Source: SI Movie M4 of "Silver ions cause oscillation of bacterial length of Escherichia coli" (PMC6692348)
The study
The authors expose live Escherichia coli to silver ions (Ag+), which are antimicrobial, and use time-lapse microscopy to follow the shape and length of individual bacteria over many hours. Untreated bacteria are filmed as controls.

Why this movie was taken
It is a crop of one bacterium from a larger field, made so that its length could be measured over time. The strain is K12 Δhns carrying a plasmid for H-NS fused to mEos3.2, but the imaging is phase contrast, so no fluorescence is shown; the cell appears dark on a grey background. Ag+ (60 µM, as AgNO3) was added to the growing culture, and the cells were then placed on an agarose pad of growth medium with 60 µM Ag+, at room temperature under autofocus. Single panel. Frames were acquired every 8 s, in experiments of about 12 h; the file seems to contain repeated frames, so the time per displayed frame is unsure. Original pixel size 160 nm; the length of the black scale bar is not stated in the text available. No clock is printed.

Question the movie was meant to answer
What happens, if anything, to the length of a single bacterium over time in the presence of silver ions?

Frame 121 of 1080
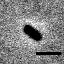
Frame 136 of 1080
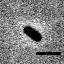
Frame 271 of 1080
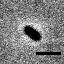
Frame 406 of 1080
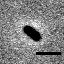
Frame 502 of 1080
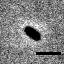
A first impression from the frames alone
Contraction is far faster than swelling, as in a fill-and-release cycle. Seen: the notes locate the two large losses at frames 231-239 and 455-467 (about five and eight minutes at the inferred 40 s per frame), whereas the re-expansion between them takes about two hours; sheet frames 216/247 and 431/502 show the before and after states. Inference: slow solute and water gain followed by sudden release through a stretch-opened channel or a membrane tear that reseals would give this asymmetry. Random focus drift has no obvious reason to be fast in one direction only. Neither ions nor channels are visible.

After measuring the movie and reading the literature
Silver-stressed bacterium shrinks abruptly, twice, with recovery between
One silver-treated E. coli cell twice lost about an eighth of its length within 5 to 8 minutes and regained it over about two hours in between, but only one of 14 other measured cells showed an abrupt fall followed by slow regain, so a general rule of slow swelling and fast release is not shown.

The two abrupt shortenings are real. On a 40 s per frame clock, set by the parent movie's time stamps, the cell shortened from 20.6 to 18.0 px in 5.3 min and later from 20.8 to 18.1 px in 8 min; regaining its length between them took 117 min. Each loss is 13%, about 0.43 um, many times the frame noise. The parent field M1, the same recording encoded separately, shows the same falls (r=0.98), and after drift correction both poles move inward.

Focus alone does not explain it. Width fell only 4-6%, whereas simulated blur alters width at least as much as length, and a neighbour lengthens as this cell first contracts. Halo and edge sharpness do follow length, so a small height or tilt contribution remains possible.

The generalisation fails its tests so far. In 14 other usable cells of M1 and M2, 6 show a fall of at least 9.5% in about 8 min, but only 1 then regains length slowly; M1 cell 6 rises as fast as it falls, and 4 cells do not clearly recover. Large falls outnumber large rises 7 to 2 in these cells, yet by largest step only 8 of 14 favour falls. This cell itself later rises in 2.7 min and falls in 14.7 min, and its slow regrowth ends in a quick rise. Sign-flip tests show no direction, with little power. The no-silver control yielded 2 cells, too few to test absence.

The cause is untested. I favour, by inference, partial loss of volume through a damaged envelope, sometimes repaired; abrupt shortening on permeabilisation is known for LL-37. Whether the wall relaxed or the cytoplasm drew back cannot be seen, and the cell's fading darkness at the falls is not what water loss alone obviously predicts. A stretch channel or resealing tear is not excluded, but acts in milliseconds to seconds, and falls also began from shorter lengths. No ions, potential or dye are filmed.

The paper already plots both falls (Fig. 1A) and mentions stepwise shrinkage; its spectra and peak intervals ignore time direction, and I found no discussion of unequal speeds. What remains is a displayed event with an unproved rule. The deciding test is to compare shortening and lengthening rates in the authors' 99 quantified cells at 8 s resolution, then image a membrane dye through a contraction.

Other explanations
1. Fluctuation with no intrinsic direction, two large falls by chance, about 45% for the asymmetry only. For: sign-flip p=0.43 here and 0.14-0.99 in 13 other cells (low power); the largest fall exceeds the largest rise in 8 of 14 other cells, 5 opposite, 1 tie; M1 windows beyond 5% are balanced (2.5% falls, 2.3% rises). Against: events of at least 9.5% are 7 falls (6 cells) to 2 rises (2 cells) in the 14 others; windows beyond 10% are 0.70% falls to 0.07% rises in M1 (this cell included) and 1.0% to 0.24% in M2. Few events, threshold chosen after seeing the traces.
2. Focus or cell-height change, about 10% as main cause. For: long states have a weaker halo (r=-0.68) and softer edge (r=-0.62), edge sharpness is shared between cells (r up to 0.57), and the crop is clipped to black. Against: simulated blur of a clipped capsule widens it at least as much as it lengthens it (18.35 to 18.95 px long, 9.15 to 9.95 wide), opposite to 2.7 px against 0.4-0.55 px; M5 lengthens when this cell first falls.
3. Tilt out of plane, about 5%. A 13% projected loss needs about 30 degrees; the poles shift unequally (0.8 and 0.5 px) and height was not measured, so a small part is possible.
4. Plasmolysis inside an unchanged wall, about 25%, a subtype of the favoured account. Mostly axial loss fits; no polar cap can be resolved.
5. The paper's growth/damage balance. It produces oscillation and stepwise shrinkage; not tested here against the speeds.

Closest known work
Nearest for the data: PMC6692348 (opened, source): same cell, same falls plotted as oscillation; speed asymmetry not analysed.
Nearest for the mechanism: PMC5509375 (opened, passages): E. coli under LL-37 shrink abruptly as membranes are permeabilised, attributed to osmolyte loss. Same: abrupt single-cell shortening under membrane attack. Differs: peptide, with dyes; repeated recovery not described in the passages read.
PMC3869158 (opened, passages): hypo-osmotic shock of channel mutants; partial GFP leakage read as rupture with resealing, within seconds; no repeated cycles.
PMC13251856 (opened, passages): polymyxin B makes E. coli shorter and rounder within an hour, about 26% less membrane area, then growth recovers; population means.
PMC10113371 (opened, passages): membrane damage fluctuates with repair in single starved E. coli; dye uptake rather than length.
PMC11928028 (not opened, abstract only): light-triggered electrical events in E. coli needing mechanosensitive channels.
Left as new: only the speed asymmetry of two falls in one cell, with one partial parallel in M2. Nine searches found no report of slow-swell/fast-collapse cycles under silver.

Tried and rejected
Repeated or spliced frames (none among decoded frames); shared illumination step (background flashes are shared by M4-M6, length changes are not); threshold or blur as sole cause (simulation); movement of one pole only (both move). A directional rule across cells: not established (7 falls to 2 rises at 9.5% or more, but 8 of 14 cells by largest step). No-silver control: 2 trackable cells; at the silver cells' rate of about 2.5% of windows only about 3 falls would be expected in 112 windows, so zero carries little weight. M2 tracks 1, 2, 3, 6, 8, 9 were left out for jumps or noise, and M1 cell 4 for tracking dropouts. M1 and M2 are coarse (about 0.33 um per pixel) and compressed.

